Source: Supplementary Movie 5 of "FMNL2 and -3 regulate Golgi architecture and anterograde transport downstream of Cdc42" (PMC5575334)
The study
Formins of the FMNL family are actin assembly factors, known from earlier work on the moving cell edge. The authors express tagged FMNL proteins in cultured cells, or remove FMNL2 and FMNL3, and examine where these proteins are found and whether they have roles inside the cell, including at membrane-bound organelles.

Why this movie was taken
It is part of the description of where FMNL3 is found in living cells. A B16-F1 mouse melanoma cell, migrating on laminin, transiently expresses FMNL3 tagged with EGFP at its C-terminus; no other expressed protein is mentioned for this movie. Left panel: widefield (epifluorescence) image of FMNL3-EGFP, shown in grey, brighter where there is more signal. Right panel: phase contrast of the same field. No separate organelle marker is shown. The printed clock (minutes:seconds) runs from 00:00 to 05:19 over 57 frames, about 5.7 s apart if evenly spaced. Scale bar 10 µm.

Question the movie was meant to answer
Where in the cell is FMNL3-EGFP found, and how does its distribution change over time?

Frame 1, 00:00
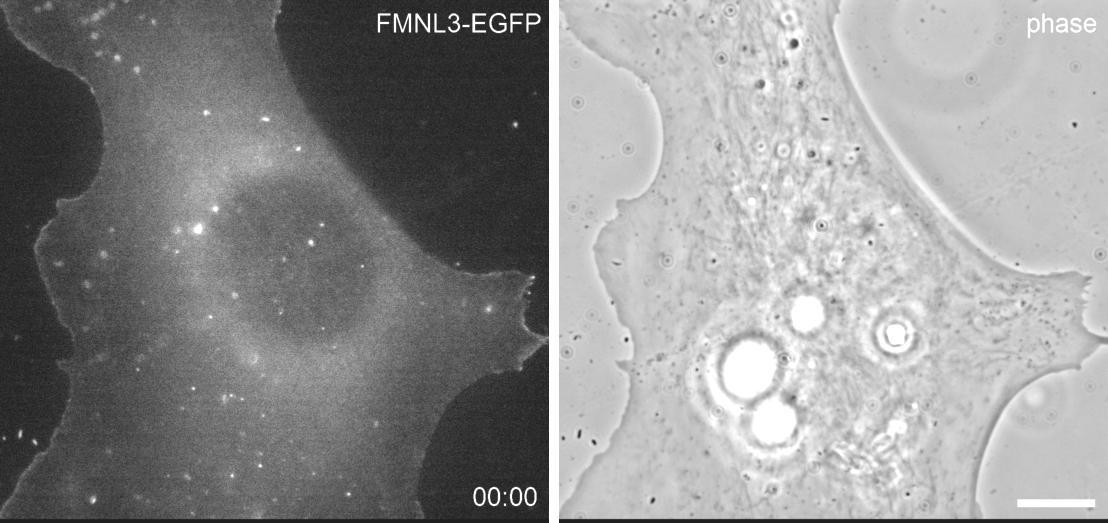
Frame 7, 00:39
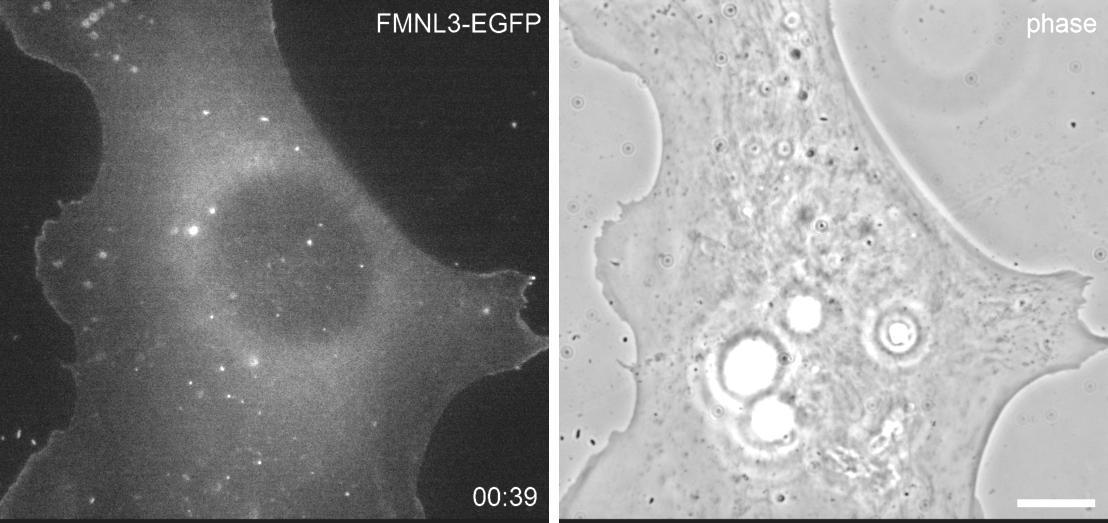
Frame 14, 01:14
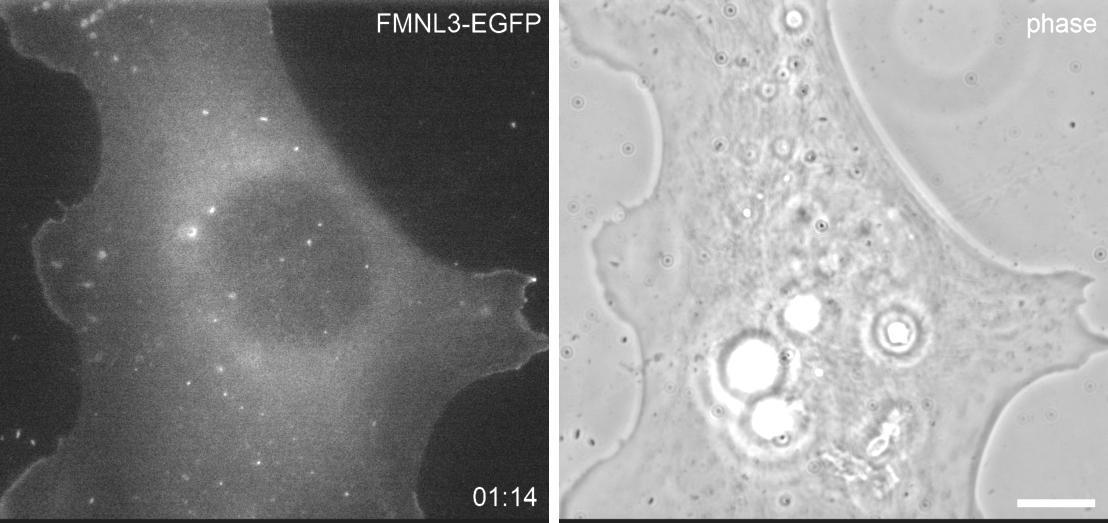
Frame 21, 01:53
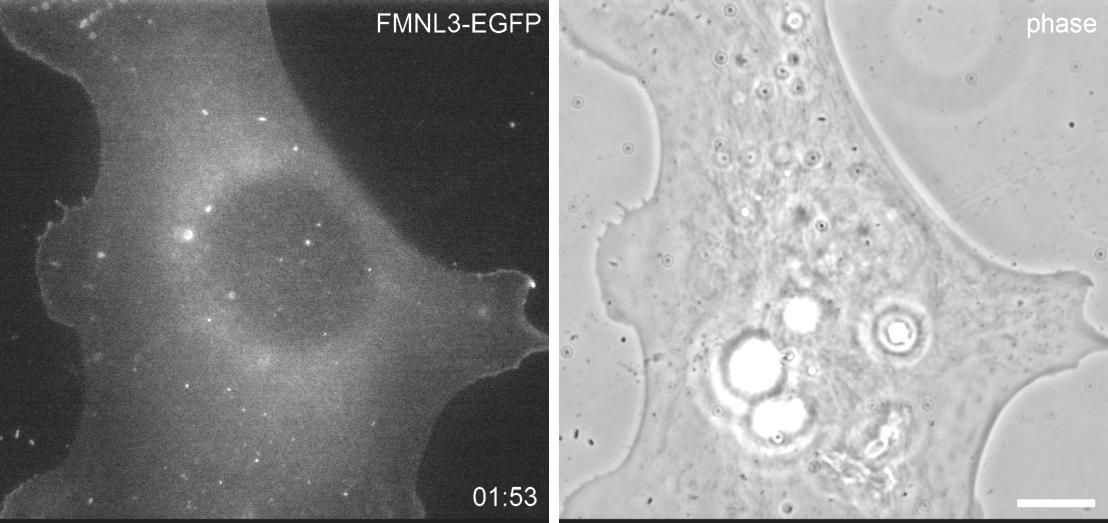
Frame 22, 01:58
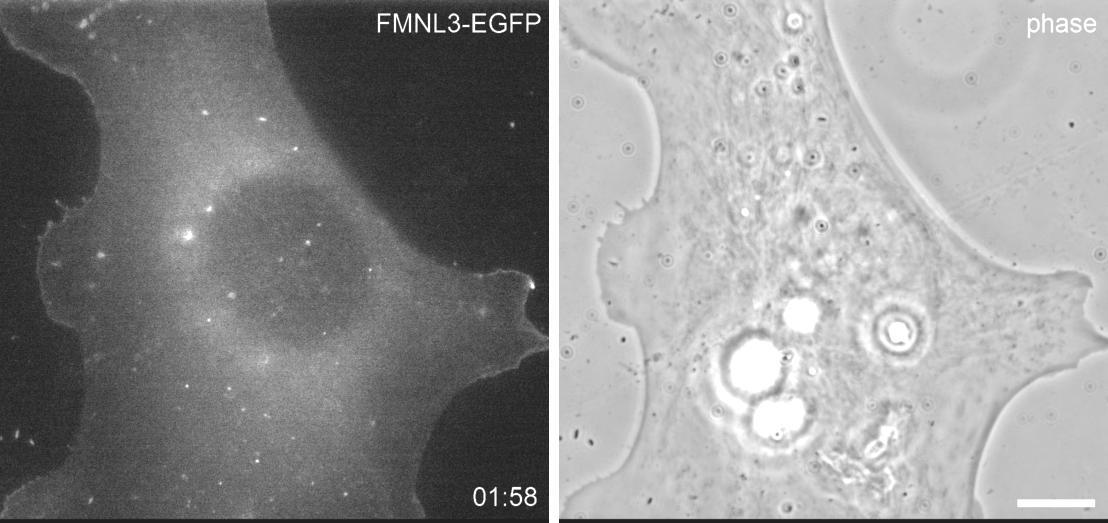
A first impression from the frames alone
An FMNL3 punctum stays fixed while the left edge retracts past it, and is left outside the cell. Seen: the lobe starts with about three or four puncta. The one nearest the margin keeps nearly the same position relative to particles on the glass for the whole movie. The edge reaches it at about 02:29-02:39, where it sits on a spike or retraction fibre. From about 03:59 to 05:19 a faint streak at the same place lies beyond the margin. A neighbouring punctum looks stretched along the retraction direction around 01:23. Established: retraction fibres are held by substrate adhesions and can leave membrane behind. Inference: some lobe puncta treated in the notes as small carriers may instead be FMNL3 at adhesions, ventral membrane patches or fibre anchors, and FMNL3-bearing membrane may be shed. A fluorescent particle that was always under the cell is the main alternative.

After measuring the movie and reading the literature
Glass speck beneath a spot thought shed
A glowing spot that seems to be left behind by a retreating cell edge contains a dark particle stuck to the glass that was already there in the first frame, while about 60% of its glow came from the cell above and disappeared as the edge passed.

What cannot be tested comes first: there is no untransfected cell, second colour, or membrane or adhesion marker, and this is one spot in one cell.

The sighting is real. After registration to the glass, the spot nearest the left margin holds its place within about 2 px (0.25 µm) while the margin on its row withdraws 6.9 µm. The faint streak outside the cell after 03:34 continues the early punctum.

The idea that FMNL3-bearing membrane was shed there is not supported. The phase panel shows a dark, slender body at the same place and tilt in the first frame, under the intact lobe, and still there once the cell has gone. Five of six strongly dark particles on glass never covered in the movie also fluoresce in the EGFP channel; one does not. Once bare, the spot has the same integrated signal (683) as one of them (690) and lies on its particle with the panel offset that other particles show. The uncovered zone held no clear excess of spots, two against about 1.5 expected, though that detector missed this spot and so is weak evidence. The simplest account of what remains outside is a faintly fluorescent speck that was always there. Its fluorescence could still be EGFP residue.

Debris does not explain everything. About 60% of the early signal, after bleaching correction, depended on the cell and was lost as the edge crossed. This part was centred 0.36 µm from the residue, mainly inward, so it was beside the particle and not simply the particle glowing more strongly. It stayed fixed to the glass through frames 1-22. A fold of membrane, a vesicle, extra thickness, or FMNL3 at an adhesion or ventral patch would all fit. Other dark particles under the cell show no general extra signal (median 10.7, n=22, against 17.0, n=2, on bare glass), so this is not a rule. Focus changes affect the spot by about 30%, but the sustained fall is not shared by glass particles.

A caution follows for this movie only. Of 127 puncta detected under the cell, 31 were both persistent and matched to phase-dark bodies; 27% of all puncta matched such bodies, against 2-8% with panels offset. Another 32 persisted without a dark body, and 61 were transient without one, as expected of vesicles. Some of the 31 may be immobile organelles. The paper cites the movie for 'highly dynamic vesicles', which the transient group fits, and does not mention the fixed group. The FMNL2 movie showed no left-behind spot but uncovered little glass.

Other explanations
1) FMNL3-bearing membrane shed in retraction or left on a fibre. For: spikes form near the spot. Against: the dark body pre-exists; the signal falls to glass-particle level; the residue lies on the particle. About 0.05; a thin membrane residue on the particle cannot be excluded.

2) FMNL3 at an adhesion, ventral patch or fibre anchor beside the particle, as the cause of part (b). For: glass-fixed over frames 1-22, elongated, lost with the edge, not concentric with the particle. Against or missing: no adhesion marker, n=1. About 0.25.

3) Membrane or cytoplasm draped over or folded beside the particle, without FMNL3 enrichment, as the cause of part (b). For: simplest, and asymmetry is possible. Against: particles under the cell show no general extra signal: median 10.7 (n=22) against 17.0 on bare glass (n=2) at matched darkness. About 0.4; the rest is an overlying vesicle or an optical effect.

4) Residue of an earlier cell track: a version of (a), about 0.1.

5) Drift or a different late object: excluded by continuous registered tracking. Focus: P1 varies about 30% between refocus points, and the phase refocus at frame 23 is weak (-30 to -32 at P1, -32 to -36 at a glass particle). Focus could contribute to the single step 22-23, but not to the sustained fall, which glass particles do not share.

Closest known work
PMC5575334 (opened): same movie, read as dynamic vesicles; fixed particles not separated. This is the nearest paper; what is left as new is only a caution about this movie.
PMC9950420 (opened in part): migrasomes swell on retraction fibres; here the object precedes the fibre and does not grow.
PMC5364437 (opened in part): FMNL2/3 loss leaves vinculin adhesion number and size unchanged in B16-F1; FMNL3 at adhesions not in the passages read.
PMC12864879 (opened in part): membrane curvature recruits Cdc42/FBP17/N-WASP; FMNL not found in the passages returned.
PMC11081009, PMC12887596 (search abstracts only): material left on retraction fibres.
One search for debris mistaken for puncta gave no direct match.

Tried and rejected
Left-glass registration failed once the edge moved. Two scripts stopped on a panel-width mismatch (rerun in 14, 16, 37). My first account, one speck with cell draped concentrically, was narrowed after a check showed the lost signal is off-centre. 'All lobe puncta are debris' rejected: P3 slides and vanishes; P2 at (104,254) fades from 86 to about 20 while its phase image changes. (48,221) is not fluorescent debris. General draping not established.

